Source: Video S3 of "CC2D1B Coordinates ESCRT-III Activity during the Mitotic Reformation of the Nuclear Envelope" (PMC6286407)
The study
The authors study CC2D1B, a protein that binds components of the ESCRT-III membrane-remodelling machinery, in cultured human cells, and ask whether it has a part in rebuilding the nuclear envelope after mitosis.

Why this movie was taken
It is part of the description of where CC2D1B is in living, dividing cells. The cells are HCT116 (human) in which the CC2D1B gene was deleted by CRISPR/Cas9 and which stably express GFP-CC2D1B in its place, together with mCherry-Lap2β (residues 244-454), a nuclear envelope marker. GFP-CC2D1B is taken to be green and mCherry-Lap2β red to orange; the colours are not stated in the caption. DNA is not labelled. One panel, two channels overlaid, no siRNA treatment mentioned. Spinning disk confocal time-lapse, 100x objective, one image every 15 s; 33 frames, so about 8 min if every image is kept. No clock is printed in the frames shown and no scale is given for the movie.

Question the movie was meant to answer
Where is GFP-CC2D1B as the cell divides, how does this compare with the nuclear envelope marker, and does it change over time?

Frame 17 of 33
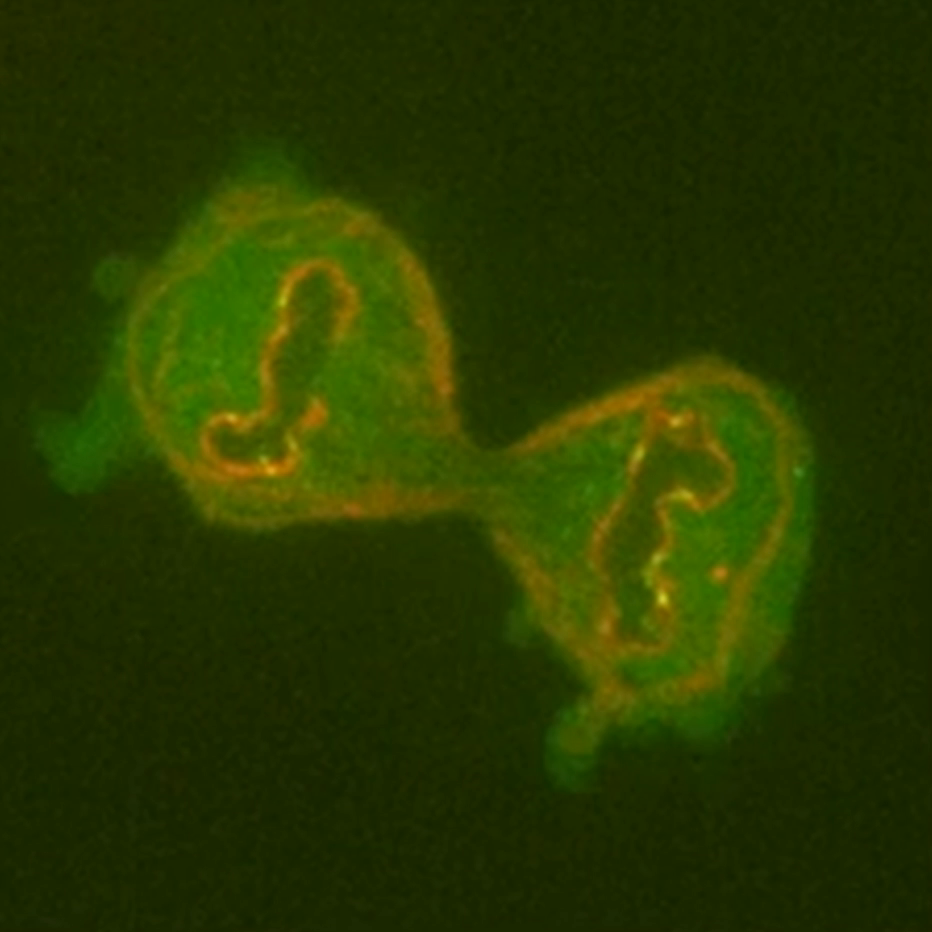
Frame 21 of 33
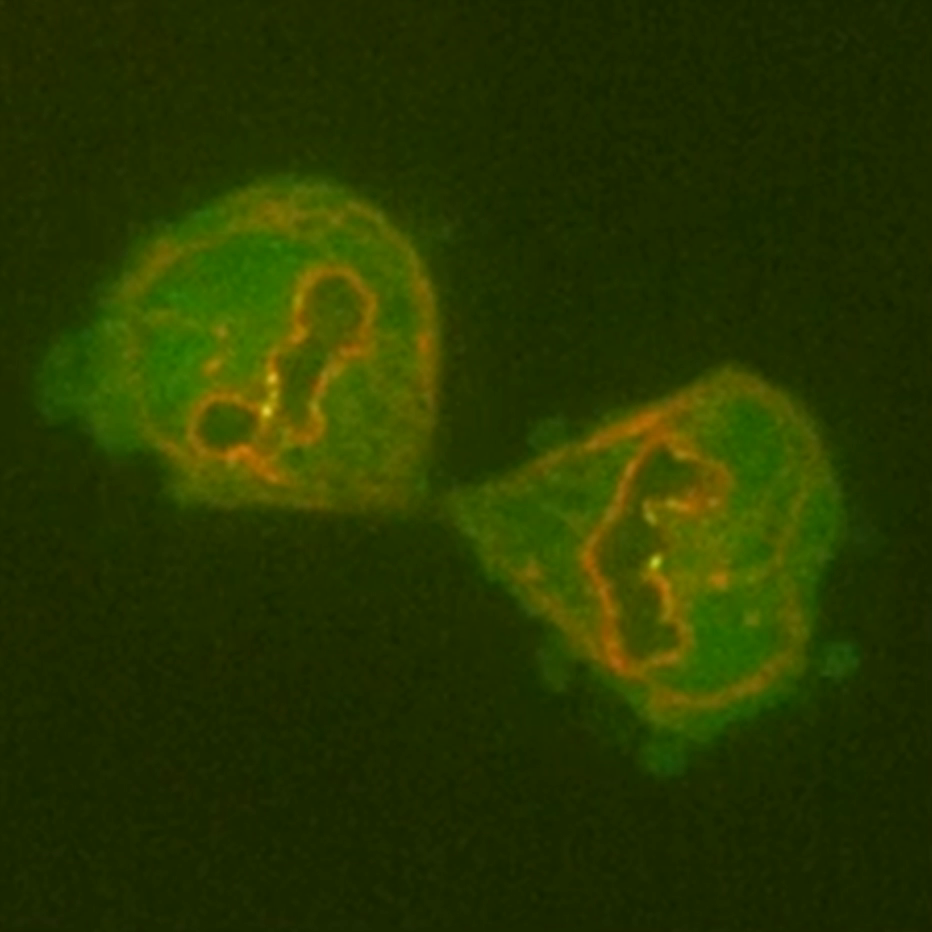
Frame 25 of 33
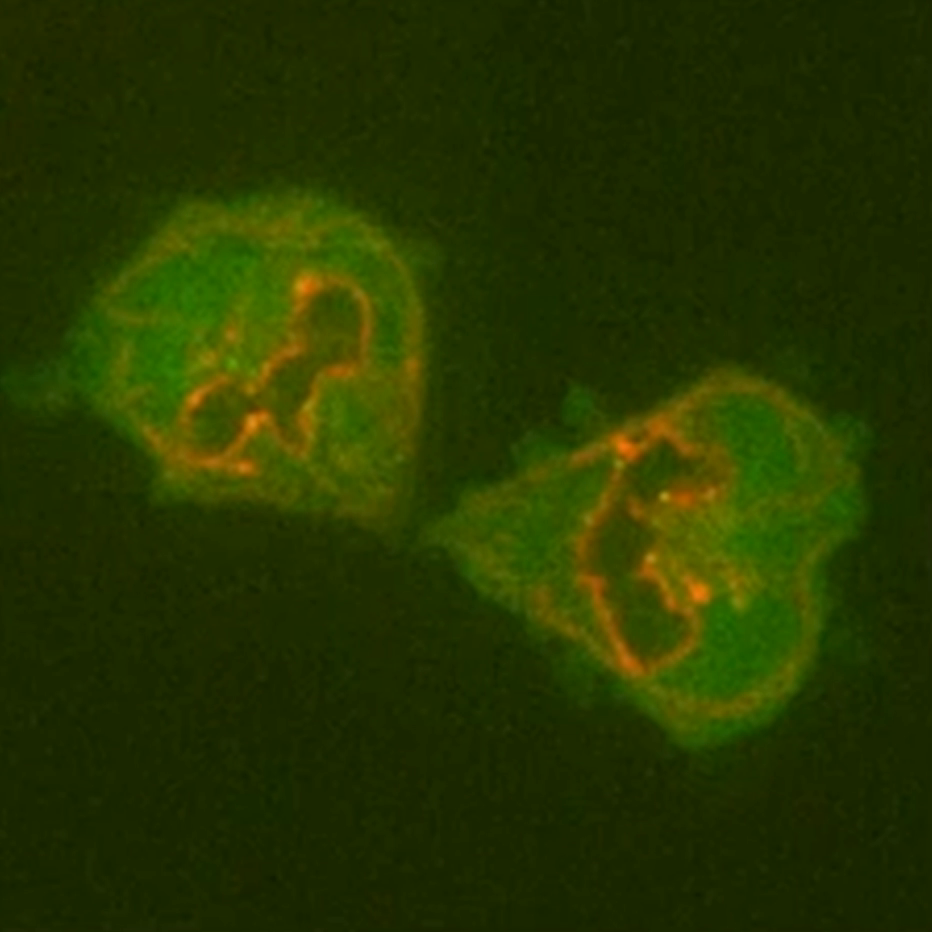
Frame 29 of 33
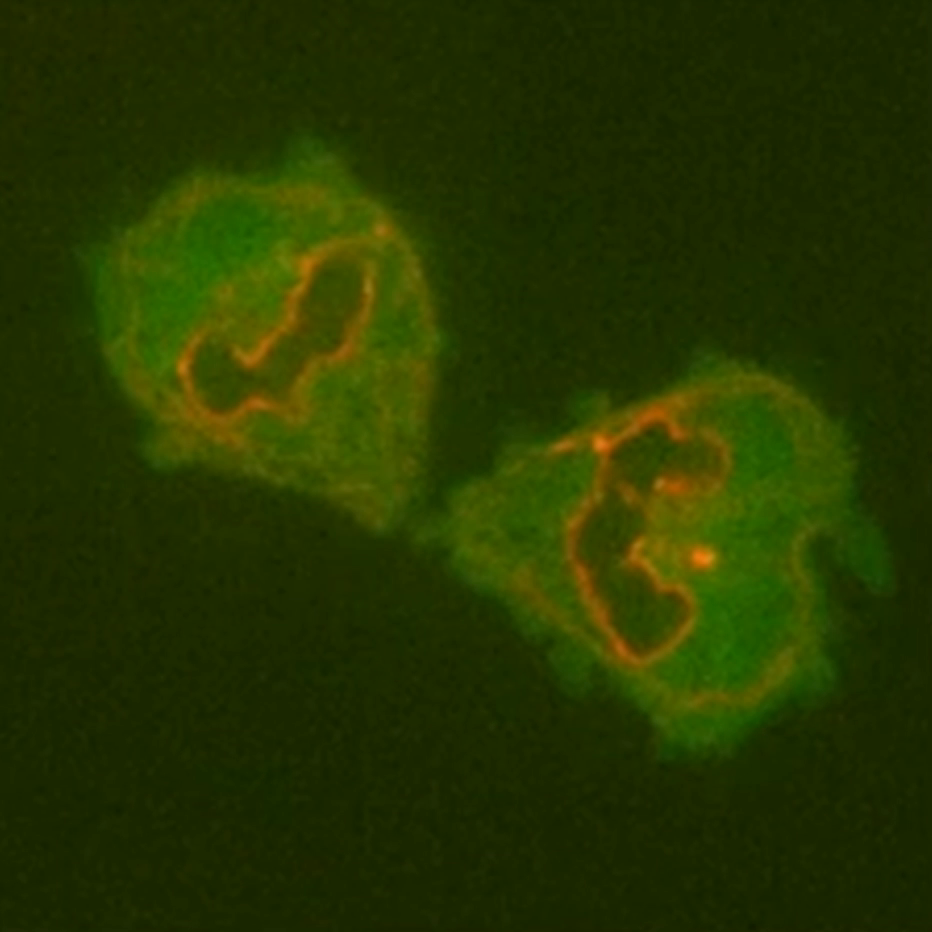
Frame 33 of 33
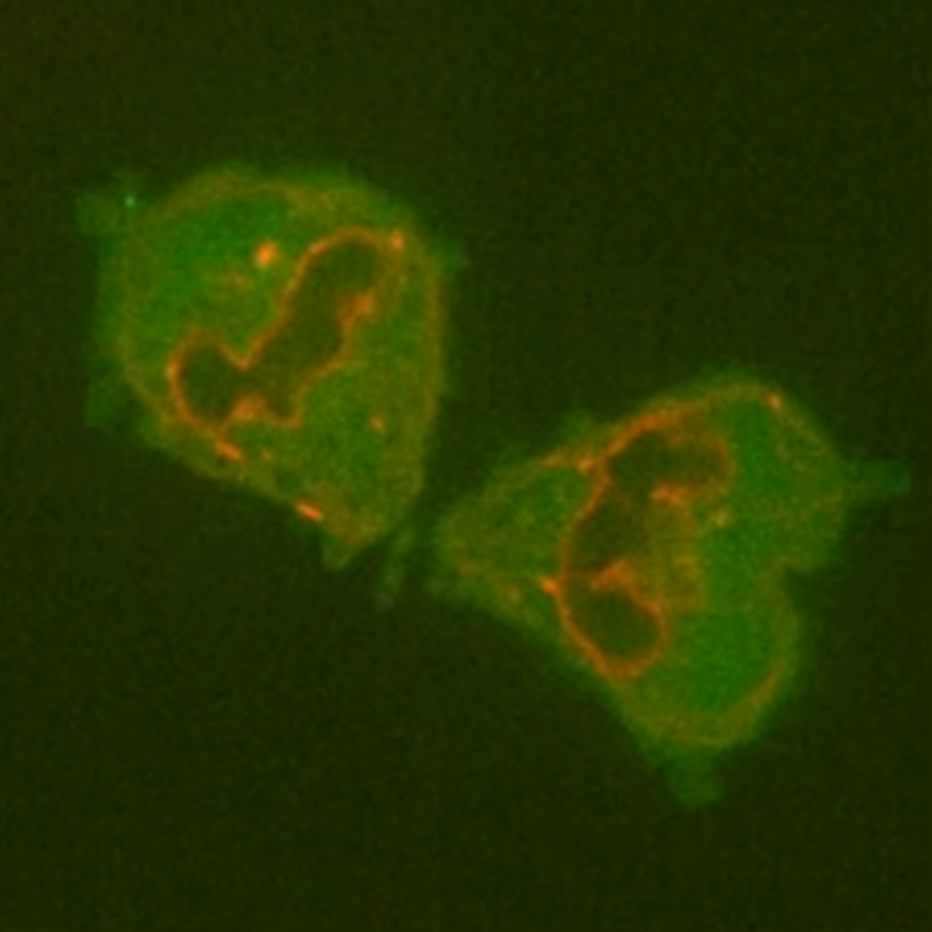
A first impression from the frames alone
Nuclear indentation, a wedge of Lap2β membrane and a cortical cleft lie on one axis, at the site of the longest-lasting CC2D1B foci. Seen: from about frames 18-22 the cortical Lap2β layer bows inward and thin Lap2β strands run between it and the pole-facing nuclear indentation. By frames 23-30 a hazy, spotted Lap2β wedge separates two GFP-rich, ER-poor lobes of cytoplasm, and the cell outline is notched on the same axis, so the daughter looks heart-shaped. This indentation also keeps the sister's most persistent CC2D1B foci. Established: centrosomes and astral microtubules lie on the pole side and organise ER. Inference: one microtubule structure (centrosome plus aster or remnant spindle fibres) may link cortex, ER and envelope, shaping the nucleus and slowing local closure, so CC2D1B persistence would follow a whole-cell mechanical axis and not just hole size. Bleb retraction beside the cleft or a tilted fold could also give the alignment.

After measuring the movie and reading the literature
Dented nucleus, membrane wedge and cell notch align
In one of two newborn daughter cells, a dent in the re-forming nucleus, a wedge of membrane beside it and a later notch in the cell edge lie on one line; the dent probably marks the old spindle pole, but the cause of the notch is untested.

First, the limits. The proposed link needs tubulin, a centrosome marker, depth and acute microtubule severing in such a cell. None exists for this movie, so the cause of the shape is untested.

What is seen: in 1 of 2 daughters the re-forming nucleus has a pole-facing dent, a hazy Lap2beta wedge fills it, thin strands reach the cortex, and the cell edge later becomes notched on the same line. The parts appear in order. The dent and CC2D1B foci on its flank are there by frames 12-16. The cortical membrane layer bows in by about 1.5-1.8 um at frames 21-24. The edge is a one-sided step until about frame 28, then a shallow two-sided notch. 'GFP-rich lobes' is not supported: green looks nearly even and the lobes are poor in red.

What makes the dent? In 2 of 2 daughters of the paper's tubulin movie, a half-spindle remnant sits in the pole-facing hollow of the nucleus, with CC2D1B foci around it. A polar dent with ER is clear in 1 of 2 control Sec61beta daughters. The dent and wedge are therefore most simply the old spindle pole; for the present cell this is inferred. ER at poles and nuclei bending around poles are known elsewhere.

What speaks against one mechanical axis: the left daughter has haze, strand and pole-side late foci but no notch. Neither tubulin-labelled daughter has a notch (0 of 2). One of them keeps its longest-lived focus on the midzone side, at the tip of a central-spindle bundle. Foci in the main movie also precede the notch. Local contact of microtubules and envelope, as the authors propose, fits better.

What speaks for it, and against my reading: the cortical layer bows before the edge does; strands lie on the axis; 1 of 2 CC2D1B-depleted daughters shows ER strands to a bowed cortical layer; last rim foci are pole-side in both main-movie daughters, and last about a minute longer in the notched one.

I judge the notch more likely a low point between two blebbing bulges, in line with polar actin loss at mitotic exit (abstracts), but only moderately so. Microtubule-dependent membrane invaginations toward centrioles exist in ascidian cells. Fig. 2G shows this sister only in thumbnails, without comment. What remains new is one alignment in one cell and one plane.

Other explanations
(a) One microtubule structure links cortex, ER and nucleus and pulls in the notch. For: shared axis, strands, cortical bow before edge notch; similar strands and bow in 1 of 2 siCC2D1B daughters. Against: no notch in 2 of 2 mmc6 daughters despite dense polar microtubules, nor in the left daughter despite strand and haze. Test needed: tubulin and centrosome in this geometry plus acute severing; could not be run. Likelihood 0.2.
(b) A whole-cell mechanical axis sets CC2D1B persistence. For: last rim foci are pole-side in 2 of 2 main-movie daughters, and the notched daughter keeps them about 1 min longer. Against: foci precede the notch; in mmc6 the longest-lived focus of one daughter (x476-483,y317-342, frames 24-34) is on the midzone side at the tip of a central-spindle bundle. Likelihood 0.08.
(c) Tilted fold or out-of-plane membrane. The haze could be membrane seen en face and focus may shift at frame 25. Test needed: z-stack; not available. Likelihood 0.2 as a contributor.
(d) Red bleed-through makes the foci. Rejected for the main foci: up to 62 units remain after subtracting the late-frame slope of 0.24.

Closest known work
Nearest: PMC6286407 (opened, the source): CC2D1B at microtubule/envelope crossings in the same cells. What is left as new is only the alignment of dent, ER wedge and cortical notch, in 1 daughter.
PMC12669695 (opened): segregated chromosomes and new nuclei bend around poles when Aurora A is inhibited and NuMA accumulates. Same: concavity at the pole at mitotic exit. Differs: perturbed HeLa cells, no CC2D1B or cortex in the passages read.
PMC6713755 (opened): ER concentrates at spindle poles on astral microtubules. Differs: Drosophila spermatocytes, no nuclear or cortical shape.
PMC4978527 (opened): microtubule-dependent plasma-membrane invagination under tension toward a centriole. Same idea as rival (a). Differs: ascidian epidermis, interphase.
PMC2924899 (abstract only): membrane invaginations pulled to spindle poles in C. elegans with a perturbed cortex.
PMC8490981 and PMC8065111 (abstracts only): loss of polar actin at mitotic exit.

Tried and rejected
Convexity depth of the cell mask was dominated by blebs and the neck cut, and the edge depths of a check are inflated by blebs; row-by-row edge positions were used. The cortical ridge tracker jumped to y about 700 from frame 25, so bow depths are given only to frame 24. Nuclear dent depth by GFP exclusion failed after frame 26. Lobe/wedge intensity boxes in a check were misplaced and are discarded. Late peak lists contain noise peaks of about 10-15 units, so the frame-29 focus is at the noise limit. Whole-cell-axis control of CC2D1B persistence was rejected on time order and the midzone-side focus in mmc6. Not run, because the data do not exist: tubulin, centrosome, z-stack or severing in this cell.

